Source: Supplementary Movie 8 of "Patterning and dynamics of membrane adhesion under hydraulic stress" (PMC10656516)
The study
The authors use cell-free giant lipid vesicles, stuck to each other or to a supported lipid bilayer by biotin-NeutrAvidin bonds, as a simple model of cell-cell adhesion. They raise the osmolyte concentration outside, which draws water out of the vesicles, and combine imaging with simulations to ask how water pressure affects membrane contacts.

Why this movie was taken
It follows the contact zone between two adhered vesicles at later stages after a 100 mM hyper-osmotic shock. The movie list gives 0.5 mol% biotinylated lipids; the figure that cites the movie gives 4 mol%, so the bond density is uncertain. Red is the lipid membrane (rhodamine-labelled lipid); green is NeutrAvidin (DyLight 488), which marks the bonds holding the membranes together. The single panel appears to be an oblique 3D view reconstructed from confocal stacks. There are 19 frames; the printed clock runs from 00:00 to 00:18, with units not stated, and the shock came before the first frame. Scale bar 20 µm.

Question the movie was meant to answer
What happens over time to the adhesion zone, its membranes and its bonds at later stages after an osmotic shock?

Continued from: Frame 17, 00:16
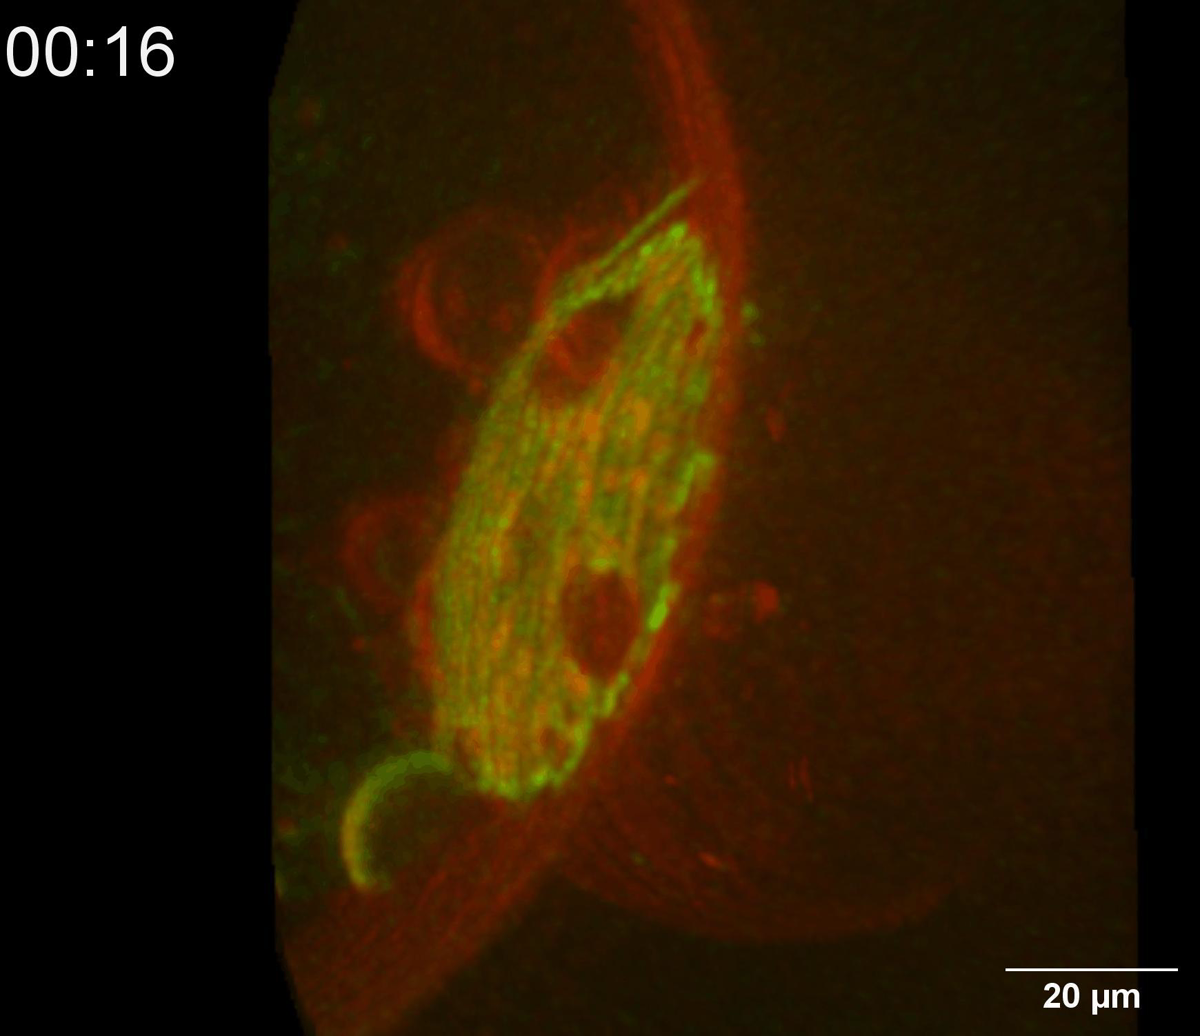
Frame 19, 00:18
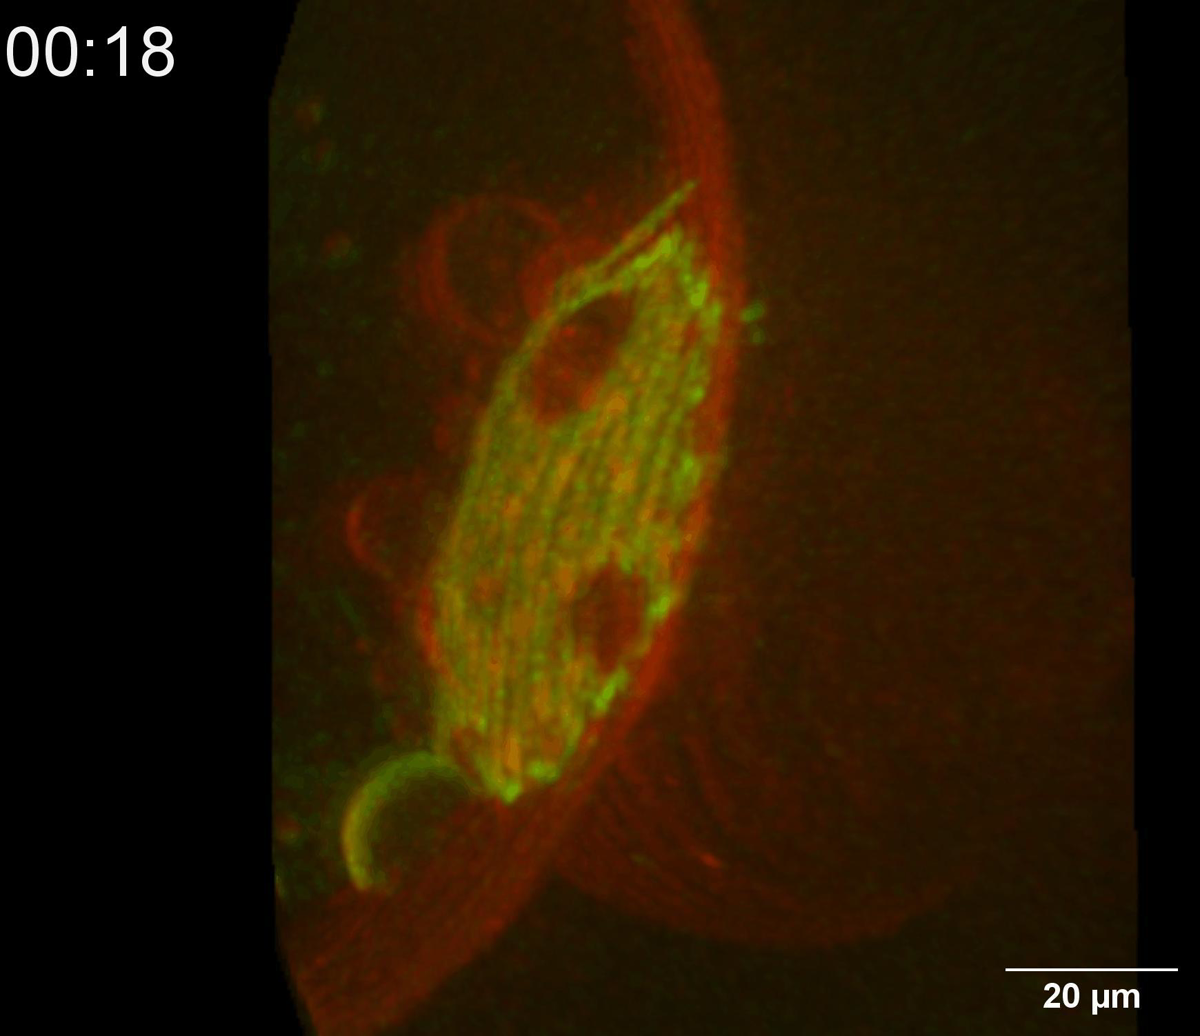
The contact ends the movie near a steady state, with two pockets remaining in a small, largely bonded sheet and round buds still standing out from it. The upper-rim pocket lengthens again by 2-3 µm, mostly by 00:17, so the zipping I inferred at 00:16 was at least partly reversible: membranes there can still separate, with mobile bonds probably shifting aside. The round lipid bud overlapping it persists, as does the larger one beside it, about 15 µm wide, so neither empties as the footprint changes. The pocket near the small vesicle loses about a fifth of its area and becomes more angular, and NeutrAvidin looks sparse where it meets the rim. That may be a weak point, but no leak is visible.

The rim retreats at most 1-2 µm and its NeutrAvidin stays in separate patches. The bud further down the rim also persists, though it is dim. Overall, the movie shows many blisters becoming few, then buds appearing as the contact shrinks, and both changes slowing as osmotic balance probably nears. Complete closure of the contact is not reached here.

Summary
Two giant vesicles are held together by NeutrAvidin bridges whose lipid anchors can probably slide in the fluid membranes. The osmotic shock draws out water. Some is probably trapped in the cleft, where it separates the membranes into blisters while bonds hold the web between them and the rim. At 00:00 many blisters dot the contact inside a NeutrAvidin-rich belt. By 00:05 most small ones have closed or merged, leaving two large ones, one at the upper rim and a side slit; at 00:03 a pocket's loss is nearly matched by its neighbours' gain. From 00:05 blisters bud: lipid roofs round up out of the bonded sheet, and by 00:10 the side slit's base has closed beside a round bud. The pocket by the belt collapses by 00:08 without its neighbours' footprints growing. Meanwhile the contact shrinks and NeutrAvidin fills most of it. From 00:13 to 00:18 two pockets change shape but persist, while the outline nearly stops shrinking. Overall, coarsening gives way to budding and shrinkage, then to near-balance.

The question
The movie answers partly. It clearly shows pockets becoming fewer (00:00 to 00:05), lipid buds with little NeutrAvidin standing out from the contact (clearest 00:08 to 00:18), and a compact, NeutrAvidin-rich contact with two lasting pockets (00:10 to 00:18). The membranes therefore mostly come back together within the sheet, while excess lipid and probably some water are kept in buds, and bonds keep a patchy rim throughout. It does not show how much water leaves, because bud volumes cannot be measured here, or whether bonds slide or break, because single bonds are not resolved. The contact loses about half its width and more than a quarter of its length; tilting could add to the first but hardly explains both. Without time units, rates remain unknown.

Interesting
1. The side slit closes (00:07 to 00:09) as a bud grows beside it to 10 µm or more (00:08 to 00:12). Closing a blister's footprint need not release its water; the bud may keep it. I am fairly sure of the timing, less that this bud came from that slit. Cross-sections through the stacks and a soluble dye outside would show whether the bud connects to the cleft and when it empties.

2. NeutrAvidin in the contact roughly doubles by 00:12 as its visible area falls by more than half. Bonds may be crowding, as models predict for shrinking contacts with long-lived mobile bonds (PMC9240675). But NeutrAvidin on the small attached vesicle also rises about 1.5-fold, so part of the gain has another cause. I am sure of the rise, unsure of its meaning. Integrating NeutrAvidin over the true 3D area, with an unshocked control, would tell. The buds carry little NeutrAvidin, but so does the vesicles' free membrane, so they look like ordinary unbound membrane.

3. A NeutrAvidin-bearing strand splits from the upper rim by 00:08 and stays to 00:18. It may be a bonded fold or tether left as the rim retreated, showing that retreat can leave adhesion behind. I am unsure; it could be a folded edge seen obliquely. Higher-resolution stacks and bleaching the strand would separate these.

